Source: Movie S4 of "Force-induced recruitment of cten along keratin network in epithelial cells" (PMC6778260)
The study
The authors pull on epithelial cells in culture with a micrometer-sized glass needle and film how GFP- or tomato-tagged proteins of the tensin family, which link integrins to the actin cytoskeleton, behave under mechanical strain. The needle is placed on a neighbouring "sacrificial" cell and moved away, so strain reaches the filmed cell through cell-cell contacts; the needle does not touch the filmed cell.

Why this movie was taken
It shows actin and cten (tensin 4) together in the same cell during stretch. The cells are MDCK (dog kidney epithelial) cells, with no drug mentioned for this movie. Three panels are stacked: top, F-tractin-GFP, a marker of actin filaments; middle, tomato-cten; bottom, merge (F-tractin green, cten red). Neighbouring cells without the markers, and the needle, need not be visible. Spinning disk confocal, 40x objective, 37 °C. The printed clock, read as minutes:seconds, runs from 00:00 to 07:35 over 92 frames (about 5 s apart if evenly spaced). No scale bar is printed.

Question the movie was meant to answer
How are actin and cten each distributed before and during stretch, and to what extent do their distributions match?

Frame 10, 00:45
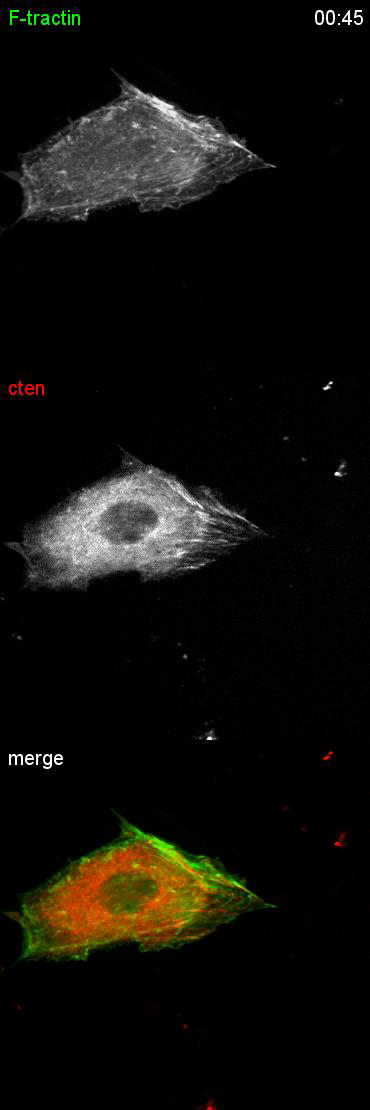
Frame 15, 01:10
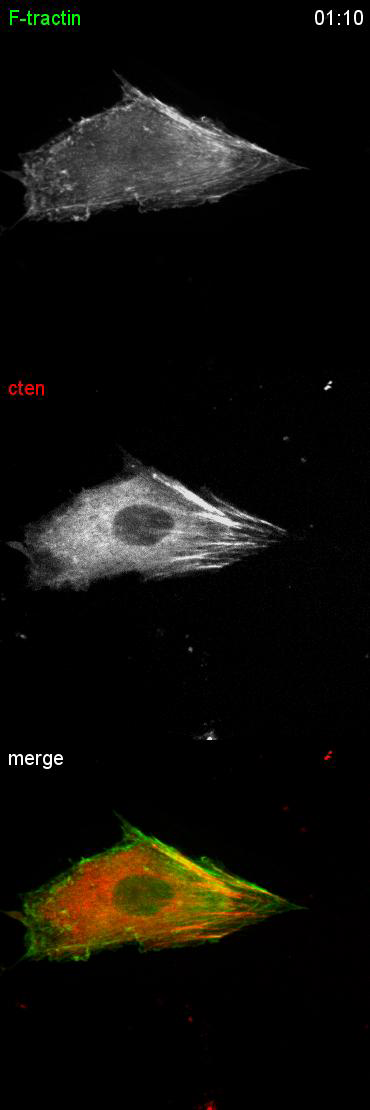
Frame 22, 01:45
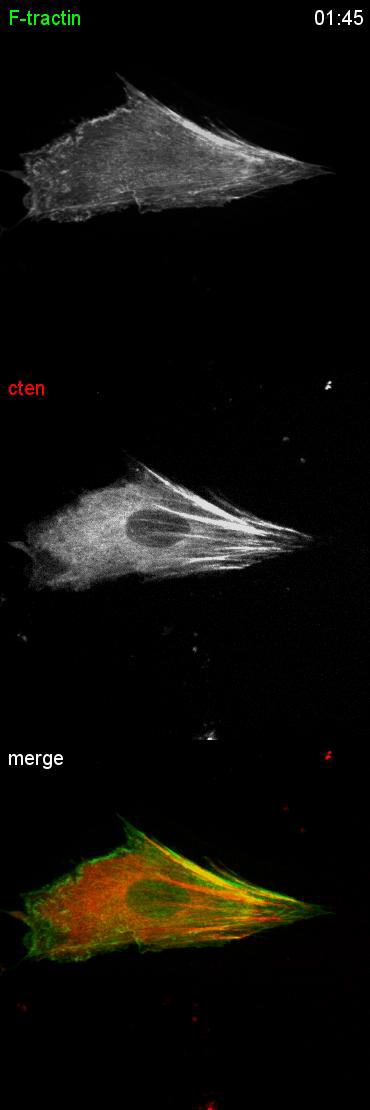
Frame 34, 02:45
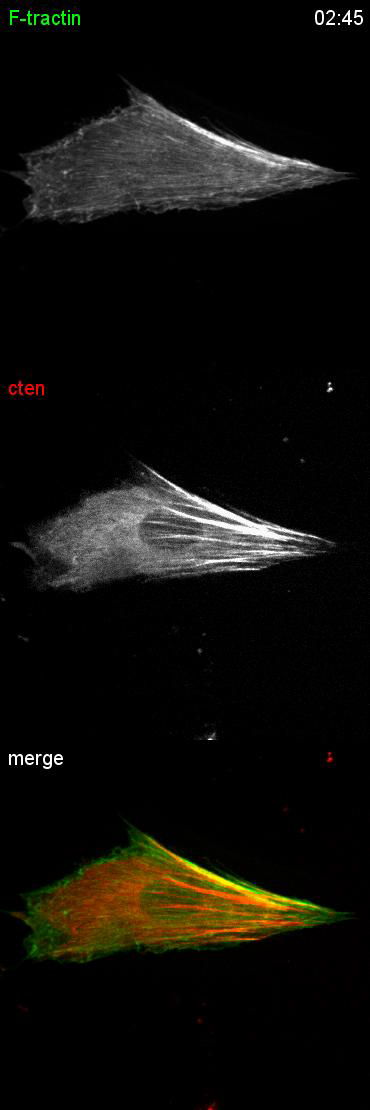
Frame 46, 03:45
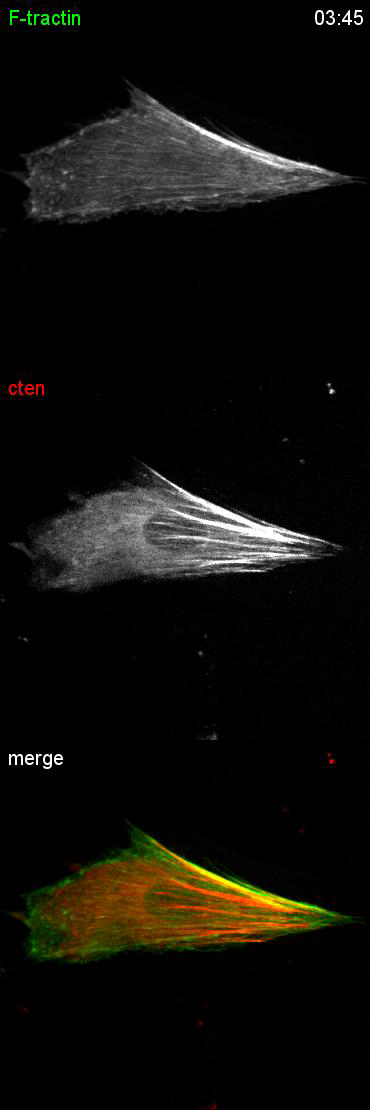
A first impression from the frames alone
Bright inner cten strands lack matching actin peaks. Seen: within one frame of the main pull, cten forms long converging strands, and the inner ones keep only modest F-tractin while many body actin fibres stay cten-poor. Mismatch in both directions argues against channel bleed-through or simple actin binding. Established: cten lacks the N-terminal actin-binding region of larger tensins, and other work cited in the notes places cten on tensed keratin. Inference: keratin or another actin-independent filament is the scaffold, although keratin is not labelled here.

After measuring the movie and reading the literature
Stretched cells: many cten strands lack actin bundles
In one pulled epithelial cell, the protein cten gathers on bright inner strands that carry little or no matching actin, which the source paper already reports for this cell and explains as cten loading onto tensed keratin filaments.

Three things first. The tests that would settle the scaffold in this cell, three-colour imaging and z-stacks, do not exist. The keratin-knockout movie could not be opened, so that evidence is the paper's. And one part of the finding came out weaker than written: inner cten strands are poor in actin, but not all are free of an actin peak.

When the MDCK cell in Movie S4 is pulled, cten leaves its diffuse pattern and lines up on strands that converge on the pulled tip. Inner strands stand 1.70-1.86 times above their flanks in cten but only 1.06-1.17 times in F-tractin, in six of six frames. Of 15 traces of inner strands over three frames, 10 have actin contrast of 0.17 or less; traces on the upper bundle reach about 1.0, so shared actin can be detected. Counted as peaks, 35 of 67 inner cten peaks have no F-tractin peak beside them and 32 do, with 30% expected by chance. In the cell body, 63 of 84 actin peaks have no cten peak. In the pulled wedge this fails: 32 of 55 actin peaks do have cten. Channel shift and saturation do not explain the mismatch. Strands begin at frame 10, with the pull, and keep strengthening.

Other movies favour keratin. In S7, 72 of 99 cten peaks have a keratin 18 peak, against 26% by chance, although keratin is dense enough to make matching easier. In the one cytochalasin D movie strands still form and some cross the nucleus; in the one tensin 1 movie none form. Zyxin is no clean negative by correlation, but its peak match, 34 of 72, resembles F-tractin rather than keratin. Seen: strong cten with weak actin. Untested in this cell: that the strands are keratin, and how force brings cten there.

None of this is new. The source paper says in its abstract that cten-positive fibres are not actin but keratin, and describes this movie as showing a shared peripheral bundle and no obvious fibrous actin along the central cten fibres. Fig. 1F plots this cell, with its tallest cten peak on a flat actin shoulder and smaller ones beside weak actin undulations. Fig. 1E and G-J give the drug, keratin and knockout tests over 18 to 26 measurements each. A 2025 review repeats the conclusion. Verdict: a sound observation and a sound reading, already the paper's main result.

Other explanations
1. Thin or out-of-plane actin along inner strands (about 5%). For: 32 of 67 inner cten peaks coincide with an actin peak and 32 of 55 wedge actin peaks with cten. Against: actin is only 6-17% above flank; strands form in cytochalasin D. Common alignment of keratin and actin along the strain could give the partial match (inference).
2. Bleed-through or misregistration (<1%). Against: 63 of 84 body actin peaks lack cten, 35 of 67 inner cten peaks lack actin; shifts do not restore a match.
3. Strain-aligned cytoplasm or volume (about 1%). Against: no strands in the one tensin 1 movie.
4. Other non-actin scaffold, such as vimentin or microtubules (about 2%). Against: keratin 18 match and keratin 8 knockout; not directly excluded in S4.

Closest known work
PMC6778260 (opened): same movie, observation and explanation. Left over: only my counts, including body actin fibres free of cten; no new biology.
PMC12383349 (passages opened): 2025 review; TNS4 lacks the actin-binding domain and accumulates along tension-bearing keratin, citing the source.
PMC13558057 (word search only): keratin bundling in stretched epithelia; no cten or tensin.
PMC9563781 (abstract only): epiplakin moves from diffuse to keratin-bound under chemical or UV stress; different protein, not mechanical.

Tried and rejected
Misregistration: shifts of ±8 px gave no meaningful gain inside. Saturation: modest and conservative.
Whole-cell correlation in S4: dominated by the shared rim, with nulls up to 0.25; replaced by inner masks.
Strict 'no actin peak' claim: rejected; about half of inner cten peaks do coincide with some actin peak.
Reverse mismatch as a whole-cell rule: rejected; it holds in the body, not in the pulled wedge.
Zyxin as a clean negative (S5): fails by correlation, 0.53-0.65 over the field and 0.39-0.48 in the pulled front from frame 9, starting at 0.72 before much stretch. By peak count zyxin (34 of 72, chance 24%) resembles F-tractin and not keratin.
Ridge fraction in S3 (184B) rises little, 0.074 to 0.093; strands there judged by eye.

